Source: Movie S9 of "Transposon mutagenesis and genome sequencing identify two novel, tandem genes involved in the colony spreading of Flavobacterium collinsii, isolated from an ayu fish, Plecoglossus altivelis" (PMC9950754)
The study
The authors work on gliding bacteria that form spreading colonies on agar. They use transposon mutagenesis in Flavobacterium collinsii, isolated from a diseased ayu fish, and deletion mutants of the related Flavobacterium johnsoniae, to study two neighbouring genes predicted to act in polysaccharide export and lipopolysaccharide synthesis.

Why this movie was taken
F. johnsoniae stands in for F. collinsii because it can be made to express GFP. The strain here is a deletion of Fjoh_0353 (predicted polysaccharide export protein); companion movies show wild type and ΔFjoh_0352. Green is GFP marking the bacteria; the text leaves unclear whether it is free GFP or a fusion protein. A cover glass was laid over a colony on agar and its edge filmed by confocal fluorescence microscopy with a 100× objective. Single panel, one frame every 3 s for about 10 min; clock in min:s. Scale bar 20 µm.

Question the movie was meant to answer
How do bacteria lacking Fjoh_0353 move, singly and relative to one another, at the edge of a colony?

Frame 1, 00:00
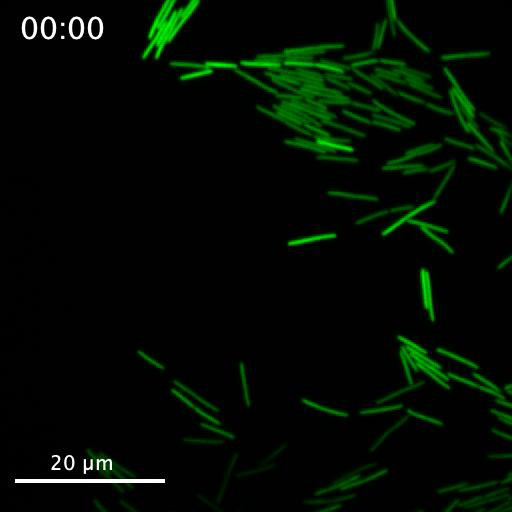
The bacteria here are *Flavobacterium johnsoniae*, slender rods that crawl over surfaces without flagella or pili. In work on this species, a motor in the cell envelope, powered by the proton motive force, carries the adhesin SprB along a looping track on the cell surface; where SprB grips the substrate, the cell is pushed along its long axis. The type IX secretion system delivers SprB to the surface. A spreading colony also depends on how cells stick to, slide past and follow one another, which surface polysaccharide could influence. This strain lacks Fjoh_0353, a predicted polysaccharide export protein, so the movie asks whether single-cell gliding, collective movement or both are altered.

At the start, the colony edge is loose and uneven. Many rods, roughly 4–6 µm long, lie side by side in rafts, the largest a few dozen cells with nearly parallel axes, while others are solitary or touch end to end, with bare agar between and ahead of them. The mutant can therefore still form aligned groups, although close packing of rods alone could produce that. GFP brightness differs between cells, probably through expression or focal depth. One frame cannot show which cells are gliding.

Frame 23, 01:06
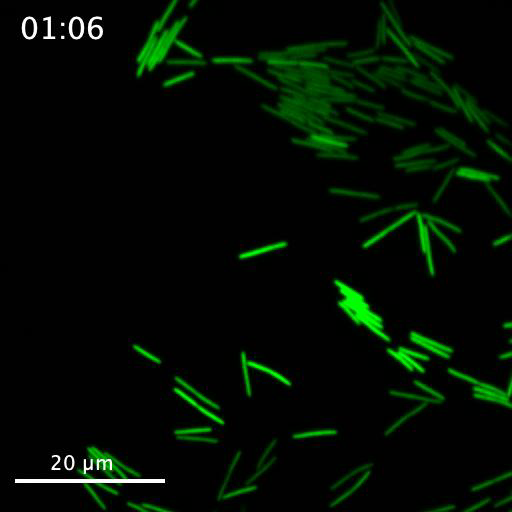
Single-cell gliding survives the loss of Fjoh_0353. A solitary rod ahead of the edge travels about 6–7 µm along its long axis onto bare agar in 66 s, roughly 0.1 µm/s. That is well below the 1–2 µm/s usually reported for wild type on glass, but the agar and cover glass here make the comparison unsafe.

Cells also move as groups. A small raft below advances its front about 11 µm outward while its members slide past one another; a splayed cell drops behind and the raft pulls clear of its followers, so cohesion is real but limited. A pair of rods, shifting lengthwise against each other, glides into a knot of cells by about 00:21 and then stalls, and a curved rod slows as it meets an upright one. Contact probably blocks motion or adds adhesion.

The largest raft barely advances, so packing alone does not guarantee collective movement. Brightness fluctuates too quickly to reflect GFP expression.

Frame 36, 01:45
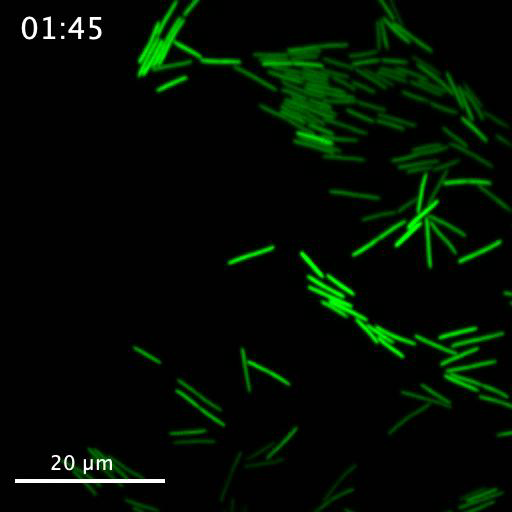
The mutant's small groups keep advancing while their cells slide past and regroup. The outward-moving raft now loosens: its lead rod slides ahead until only its rear touches the others, carrying the front about 6 µm in 39 s (roughly 0.15 µm/s). The short followers it had outrun catch up with its tail, so that separation was temporary. One of the two rods beside them joins, while the other lags. Each cell is probably driving itself, with weak side-to-side adhesion or guidance along neighbours keeping the file together.

Contact also does not simply block gliding, as I suggested earlier. A compact bundle turns by about 45°, glides roughly 10 µm into the radial knot and pushes through its centre, its members staggering as they go. Meanwhile a short rod slides out of the knot the opposite way.

The solitary rod slows to about 0.04 µm/s, and the largest raft hardly moves. Activity therefore varies among cells of one genotype, perhaps with local wetness or grip on the agar.

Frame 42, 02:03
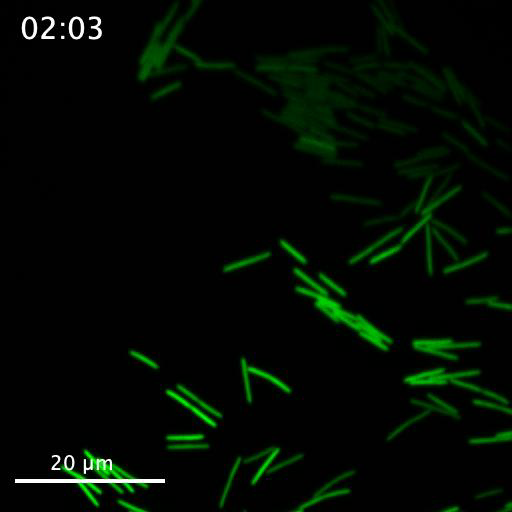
Followers behind the small raft now glide outward faster than before and gather as they go. About six splayed rods slide 3–5 µm along their long axes in 18 s (roughly 0.2–0.3 µm/s), and their leading poles converge into two V-shaped bundles. One rod changes partners, parting from the upper group and joining the lower. Cells lacking Fjoh_0353 can therefore still meet and align, probably through polar contact and weak adhesion, although chance convergence of cells heading the same way could look similar.

The raft's lead rod pulls clear at about 0.18 µm/s while the splayed tail cells swing parallel, so the file loses its leader yet tightens behind.

In the radial knot, a short rod slides out and turns alongside a longer neighbour, as a flexing rod noses in from the colony side. The knot is a passable crossing.

The largest raft and the solitary rod shift little beyond the drift of the whole field, so the solitary rod's earlier 0.04 µm/s may also be partly drift.

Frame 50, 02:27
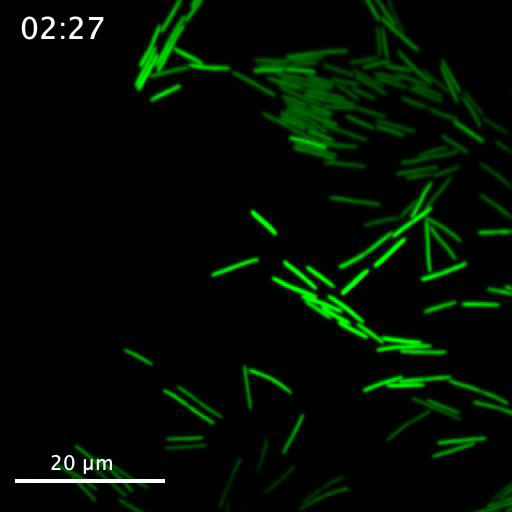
The mutant cells are linking into files: rods travelling separately now meet, swing parallel and follow one another. Both V-shaped follower bundles glide outward about 5 µm in 24 s (roughly 0.2 µm/s). The upper closes into a parallel trio that docks at the raft's tail by about 02:24, while the lower draws out into a staggered, nearly end-to-end file. Contact probably steers each self-propelled rod along its neighbour's axis, with adhesion too weak to stop sliding. The raft's former leader continues alone at about 0.23 µm/s, so it does not need the group to glide.

Two rods leave the radial knot one behind the other toward the raft's flank, and a third passes through the centre.

Near the colony's lower edge, three crossed rods spring apart. One apparently covers about 5 µm within 6 s (nearly 1 µm/s), then stalls, so losing Fjoh_0353 probably does not cap motor speed.

The solitary rod advances about 1.7 µm along its axis, more than nearby drift, so it is still gliding slowly. The largest raft stays put.

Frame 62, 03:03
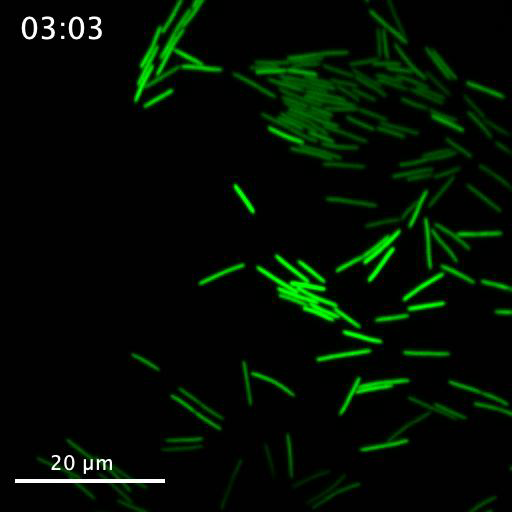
The mutant's files are coming apart again, so contact lines cells up without holding them together. The trio at the raft's tail splits: two members glide outward about 5 and 8 µm in 36 s (up to 0.23 µm/s) on diverging paths, while the third stays put. In the lower file, the paired rods advance but leave the last rod behind, and the leader swings much steeper, pivoting near its contact with them. Adhesion at the rear pole could anchor that turn, or the rods behind may push it.

Meeting still promotes alignment: a short rod from the radial knot reaches the raft's flank by 02:33 and swings parallel by 02:45. The raft itself slows to about 0.07 µm/s and its former leader, now alone, to about 0.12, roughly half its earlier speed, so slowing needs no crowding. The solitary rod creeps on at about 0.06 µm/s.

Within the stationary largest raft, one bright rod slides about 3 µm along the outer flank. Its neighbours' stillness is therefore probably local, through engagement, packing or drier agar, rather than a genotype-wide motor failure.

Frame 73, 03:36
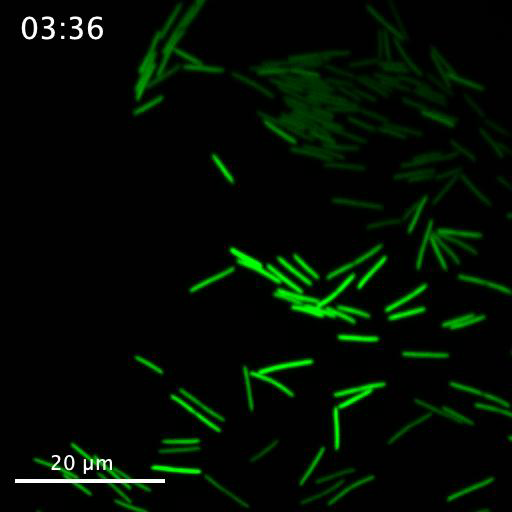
Cells lacking Fjoh_0353 glide over a wide range of speeds, and the fastest here travels alone. A rod near the colony's lower edge crosses about 28 µm of open agar in 33 s (roughly 0.85 µm/s), starting near 0.5 and briefly exceeding 1. One dim stretch makes its identity probable rather than certain, but it strengthens the case that the motor's top speed is largely spared. Being alone does not guarantee speed: the raft's former leader reaches only about 0.15 µm/s and the solitary rod about 0.05.

The raft renews its front from within: by 03:15 a short rod slides about 5 µm past its neighbours to pair with the lead rod, and the front advances about 4 µm. From the radial knot, the middle rod of a trio glides out about 8 µm, meeting the raft's flank by 03:36.

Contact also seems to transmit force. A pair abutting an upright rod moves outward with its upper pole, while that rod swings vertical and slides clear by 03:30. Pushing probably turned it, though its own gliding could contribute.

The largest raft remains in place.

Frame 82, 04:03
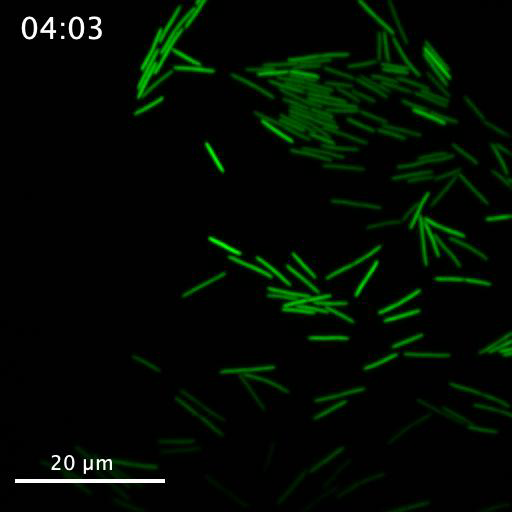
Cells lacking Fjoh_0353 also leave their partners by gliding at different speeds. A compact bundle behind the raft glides outward until about 03:48, then two of its rods slide into a staggered line and finally part. The leader covers roughly 12 µm in 27 s (about 0.45 µm/s), its follower about 8 µm. Side-by-side adhesion is therefore weak enough for unequal propulsion to pull cells apart. The raft's front does the same: a shorter rod, probably the recent newcomer, outruns its longer partner at about 0.12 µm/s.

Recruitment continues too. A bent rod glides about 4 µm into the lower followers and swings some 30° toward their axis, ending laid across them, so close contact probably steers it.

Farther down, a rod slides about 5 µm over its neighbour's pole while that neighbour pivots, again suggesting transmitted force. The upright rod departs along the edge, reaching about 0.6–0.9 µm/s by 03:48 as it swings parallel to another rod, then slides back about 1 µm by 03:51. That step probably shows a cell reversing its gliding direction.

The largest raft still holds.

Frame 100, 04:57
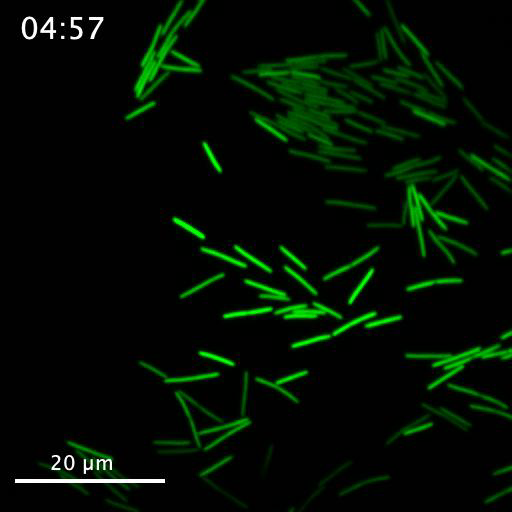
Gliding rods now arrive at the edge in succession, and their contacts redirect both them and the cells in their path. A short follower glides about 22 µm outward in 54 s (roughly 0.4 µm/s). On reaching a bent rod near 04:21 it swings about 40° to lie along it, then slides past and out; a second short rod follows to the same cell.

Just below, an incoming rod reaches one pole of a slanted cell at about 04:21. By 04:30 that pole has shifted some 3 µm outward, and the newcomer passes on to meet another rod, which also steepens. Repeated pivots at contact strengthen the case for pushing around a fixed or gripping point. A longer rod, probably the same cell throughout, covers about 25 µm from 04:21 (roughly 0.7 µm/s) and converges behind the newcomer.

Among the lower followers, the rod lying crosswise slides about 8 µm out to lead them, so its crossing was transient. The raft's front still creeps at about 0.1 µm/s, and the largest raft stays put.

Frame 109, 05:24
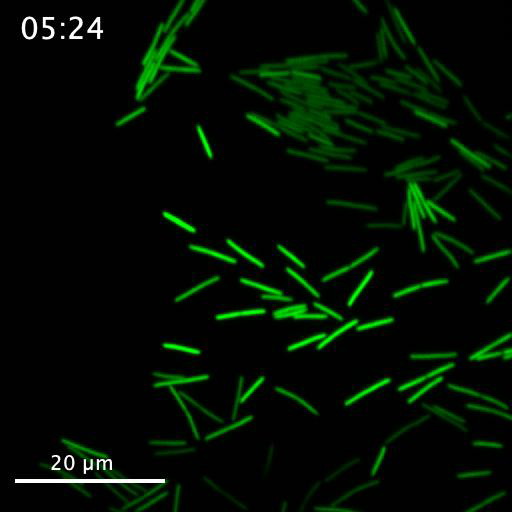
Mutant cells keep reaching the edge, and a gliding rod turns again on contact. The second short follower slides past the bent rod and reaches an upright rod by 05:12, about 4 µm in 15 s (roughly 0.27 µm/s). Forward travel then slows and it pivots some 25–30° to lie nearly alongside that rod, which hardly moves. Its leading pole is probably deflected while its own propulsion swings the rest of it.

A long rod probably leaves the file on the colony side, covering about 13 µm and slowing from roughly 0.7 to 0.3 µm/s on open agar. Speed therefore varies within one cell, perhaps with adhesin engagement or surface wetness.

Among the lower followers, a rod slides about 3 µm past the rear of an almost stationary cell, while short neighbours draw into a tighter bundle, so unequal speeds can gather cells as well as separate them.

The largest raft stays put, although its bright flank rod creeps about 1 µm outward.

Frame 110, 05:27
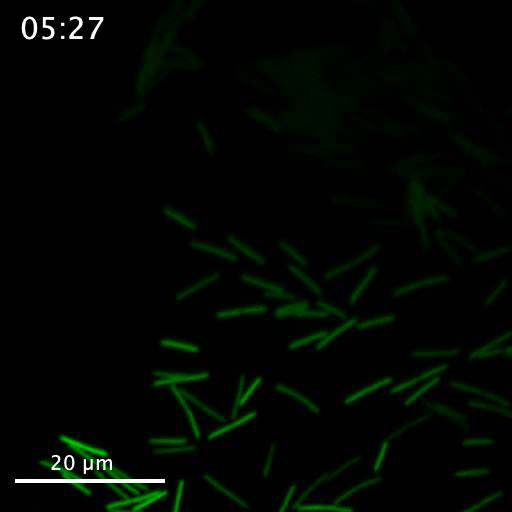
Within these 3 s, the mutant rods keep gliding at unequal speeds without rearranging their groups. On the colony side, a long rod slides about 1 µm outward along its axis (roughly 0.35 µm/s), while the shorter rod beside it moves only about half as far, so these neighbours are not rigidly coupled. Farther down, a short rod travels about 1.2 µm outward (roughly 0.4 µm/s). Near the lower edge, another shifts about 0.5 µm back toward the colony, so gliding is not uniformly outward, although that step is little larger than the field's drift of about 0.3 µm.

The bacteria have not suddenly lost GFP: the largest raft and the radial knot blur and dim together while the lower cells brighten, which fits a focal-plane shift across uneven agar. The raft's motion cannot be judged here. The short follower and the upright rod it met keep their arrangement.

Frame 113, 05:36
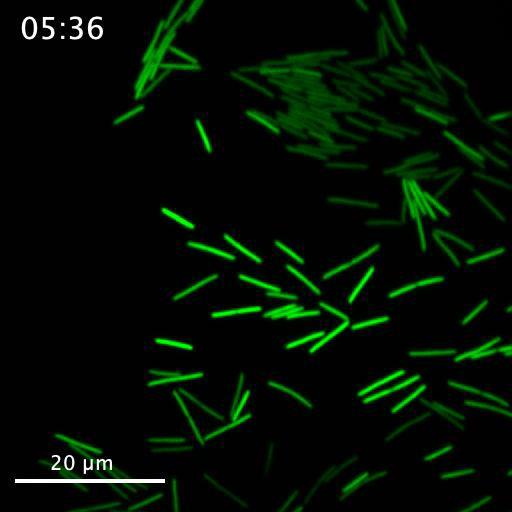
Mutant rods can reverse, and neighbours slide past one another in opposite directions, so nearby cells share no fixed heading. Behind the short followers, the long rod that had been gliding outward until 05:24 pauses, slides about 2.8 µm back toward the colony by 05:33 (roughly 0.45 µm/s), then starts outward again by 05:36. Its length and axis stay constant throughout, so this is almost certainly one cell switching direction twice. Meanwhile its parallel neighbour slides about 4 µm outward in 9 s, passing close by without dragging it along; each is probably driven by its own motor.

Alignment also continues. Near the lower edge, an upright rod glides about 5 µm (roughly 0.55 µm/s) and swings some 30–35° to lie beside a curved cell. Most of the turn comes as its leading pole reaches that cell, so contact probably deflects it. A short rod on the colony side, however, turns about 25° with no visible neighbour touching it while covering some 5 µm, so not every turn needs a push; uneven grip on the agar could do it.

The largest raft and radial knot return sharp and in place, supporting a focal shift rather than lost GFP.

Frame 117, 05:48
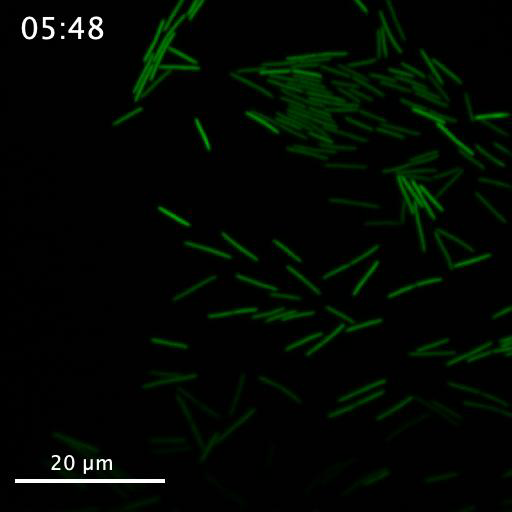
Cells lacking Fjoh_0353 keep swinging into line when they meet, yet parallel neighbours still run at their own speeds. On the colony side, a short rod glides about 7 µm in 12 s (roughly 0.6 µm/s) and turns some 25° to end beside a nearly still horizontal cell. Above it, another rod moves about 2 µm into one pole of a two-armed pair; that pole shifts about 1 µm outward and its cell steepens by roughly 10°, again consistent with pushing.

Three parallel rods farther down glide outward unequally, the middle one about 5 µm and its flankers 2–3 µm, and the short followers' bundle spreads into a staggered file. Alignments made earlier now dissolve. The second short follower leaves the upright rod it lay beside, slides about 7 µm along an oblique cell, briefly swinging toward its axis, and pushes on past a steep cell at its end. Near the lower edge, another rod slides off its curved neighbour.

The largest raft holds position. The field-wide dimming, strongest below, is probably focal or optical, not rapid GFP loss.

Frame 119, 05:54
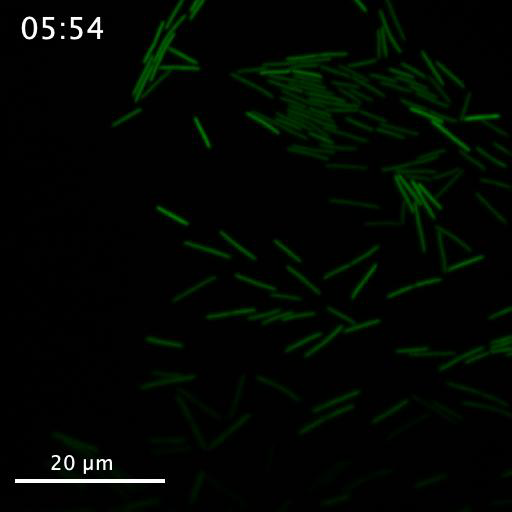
Two mutant rods are now turned at the pole an advancing neighbour presses on, the clearest sign yet that cells pass gliding force to one another. In the two-armed pair, the incoming rod moves about 1 µm outward and the touched pole shifts equally, steepening that cell by a further 15° or so while its far pole stays nearly fixed. Beside the raft, another rod travels about 1.3 µm and swings an upright cell through roughly 30°. Both poles move sideways, which propulsion along the long axis would not produce, though cells can also pivot around a gripping pole.

Colony-side, a short rod slides about 3 µm past a still neighbour, closing a 20° angle to nearly parallel. Two parallel rods below glide outward 3.5–4.5 µm; one lags, then speeds up, so similar headings do not mean locked speeds.

The second short follower leaves the cells it crossed at about 0.9 µm/s. The largest raft holds.

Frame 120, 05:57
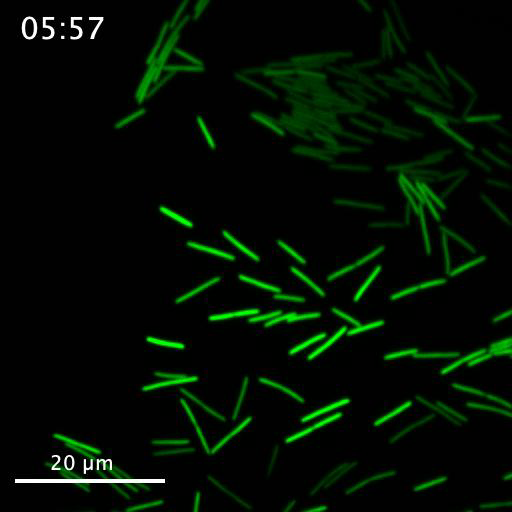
Two lower mutant rods now glide outward in step without touching. Each covers about 2.4 µm in 3 s (roughly 0.8 µm/s), after allowing for a field-wide shift of about 0.5 µm, while a clear gap and parallel headings persist. Matched speed therefore needs no visible side-to-side contact and probably reflects similar propulsion on shared terrain, though a film of fluid or slime between them would be invisible.

Colony-side, the short rod that had closed its angle slides about 2 µm onward past its still neighbour (roughly 0.7 µm/s), leaving the two nearly end to end; alignment again brings no lasting hold. In the two-armed pair, the incoming rod almost stops and the cell it touched hardly turns further, as expected if pushing drove that turn.

A rod beside the raft moves about 1.2 µm toward the colony, reaching the upright cell's upper pole. Most lower followers and the largest raft hold position. The abrupt brightening below is probably optical, not new GFP.

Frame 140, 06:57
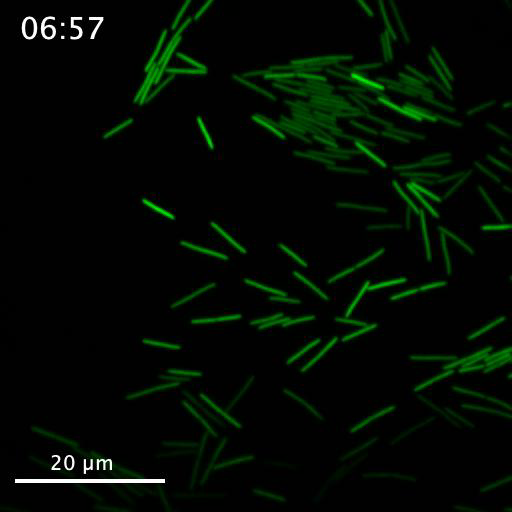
Gliding mutant rods now cross occupied parts of the edge as well as open agar. Within the largest raft, a bright rod slides about 7–8 µm outward from 06:27 (roughly 0.25 µm/s), threading between or over neighbours that hold position, so its packed cells do not seal it off. Farther down, a short rod glides nearly 30 µm at about 0.5 µm/s to reach two cells at the front.

The lower pair's matched speed was brief. One rod advances about 10 µm by 06:06, holding roughly 1.1 µm/s over open agar, while its partner barely moves, so the motor can still exceed 1 µm/s without Fjoh_0353 and shared terrain alone does not set speed. The partner then glides on; as its leading pole reaches a steep rod's lower pole by 06:36, that pole shifts outward about 1.4 µm and the cell tilts, consistent with pushing. The partner probably then swings parallel to an oblique neighbour.

The rod that pushed the two-armed pair slips away, covering about 11 µm. The turned cell does not spring back, suggesting that grip or friction holds its new angle.

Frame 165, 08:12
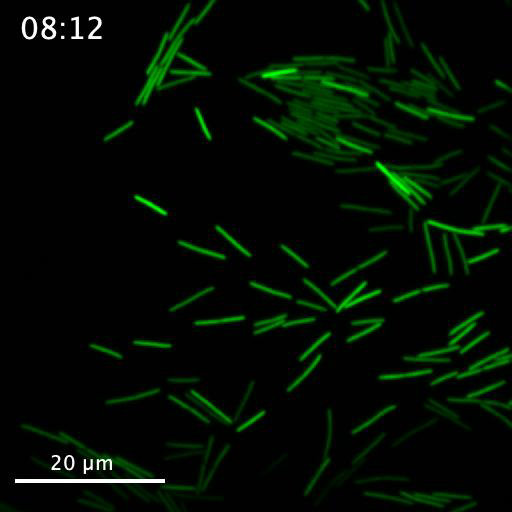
Packed mutant cells now look like a track for a gliding neighbour. The bright rod in the largest raft slides another 11–12 µm along its outer flank (roughly 0.16 µm/s) and turns about 30° as it follows the curve of cells that hardly move, so contact with neighbours or a shared groove or fluid film probably guides it.

Cohesion remains mixed. Two closely parallel rods enter from the colony side and travel about 8 µm together by 08:12, while the compact bundle below opens into staggered lines. Near the front, a parallel pair slides in opposite directions, about 2–3 µm each, until the cells barely overlap.

The short rod that reached the front leaves those two cells behind, covering about 11 µm but almost stopping after 07:48 on bare agar. Another, probably one cell throughout, crosses about 21 µm from 07:48 at nearly 0.9 µm/s, veering some 30° as it passes the pair. Fast gliding thus persists beside stalled cells.

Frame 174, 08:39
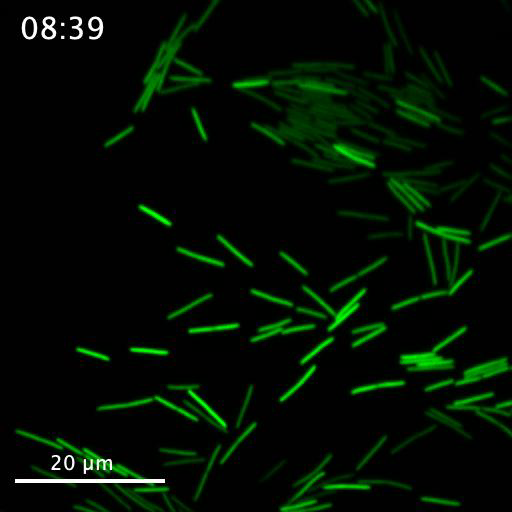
Mutant cells now build groups as readily as they leave them. Among the lower followers, oblique rods slide outward and swing some 35–40° to stack against two nearly horizontal cells, forming a compact parallel raft by about 08:30, while another oblique rod stays out. Self-propulsion plus steering on contact would suffice, though weak adhesion may then help hold the stack.

The largest raft gains a member: a bright rod leaves the bundle behind it, glides about 5 µm in 9 s (roughly 0.55 µm/s) and nearly stops beside a raft cell, now parallel. Neighbours may supply the grip or friction that brakes it. At the opposite tip, the bright flank rod slides about 4 µm, now projecting onto bare agar, so the raft exchanges cells while barely moving.

Near the upright rods, an incoming cell presses on one lower pole, which shifts about 2 µm outward by 08:24 while its upper pole stays nearly fixed, again consistent with pushing. The incoming cell then steepens too. Among the nearly still rods left by the small raft, a splayed pair closes to parallel.

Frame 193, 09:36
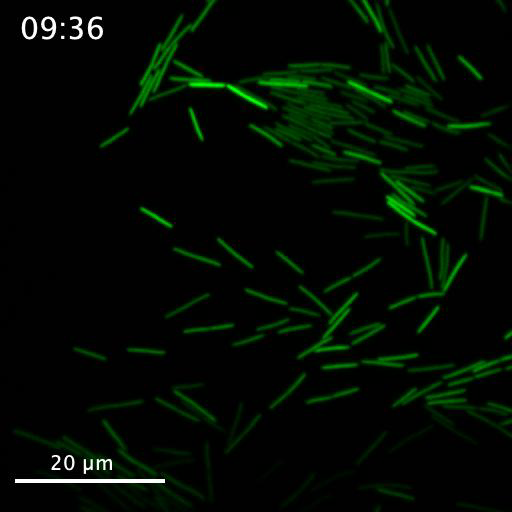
A mutant cell in the packed raft stops only briefly, and groups once again turn into files. The bright rod that had nearly halted in the largest raft leaves its parallel partner, crosses the still cells, between or over them, and covers about 16 µm (average 0.28 µm/s). The braking I put down to neighbours was therefore temporary. It slows as its leading pole reaches the rear of the flank rod. That rod has crept about 6 µm over bare agar to a separate cluster of steep parallel cells beyond the raft, so the two now bridge raft and cluster end to end.

The compact raft formed by 08:30 slips into a staggered line. Its first departing rod glides about 11 µm, meets an oblique cell's pole near 09:18 and swings some 40° to lie closer to it. The oblique rod that had stayed out turns about 30° and joins the rest. Near the upright cells, an incoming rod steepens about 30° after contact, as expected if neighbours deflect self-propelled cells while adhesion stays too weak to hold them.

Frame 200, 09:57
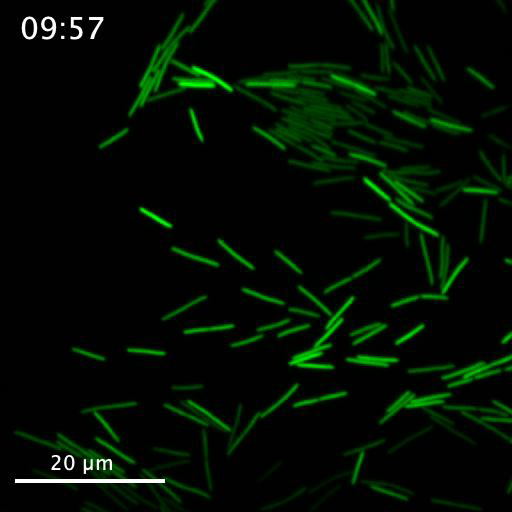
Mutant rods in the bridge do not stay end to end: the rear cell slides up alongside its leader rather than staying behind it. The bright follower glides about 5 µm in 21 s (0.25 µm/s), slipping obliquely past the flank rod's rear, while that rod advances only about 1.5 µm and remains slightly ahead. Polar contact is therefore neither a firm link nor a barrier. Two more raft rods slide outward about 2 µm past still neighbours.

Among the lower followers, three rods converge over about 3 µm into a tight stack by 09:48, then slow. A staggered pair draws level behind them, its trailing cell moving faster. Below the upright cells, a short rod turns about 20° with no visible contact, so uneven grip also steers. Near the lower edge, two rods glide back toward the colony.

Cells lacking Fjoh_0353 thus still glide, align and regroup, but their partnerships are mostly short-lived. Whether the gene normally strengthens them requires comparison with wild type.

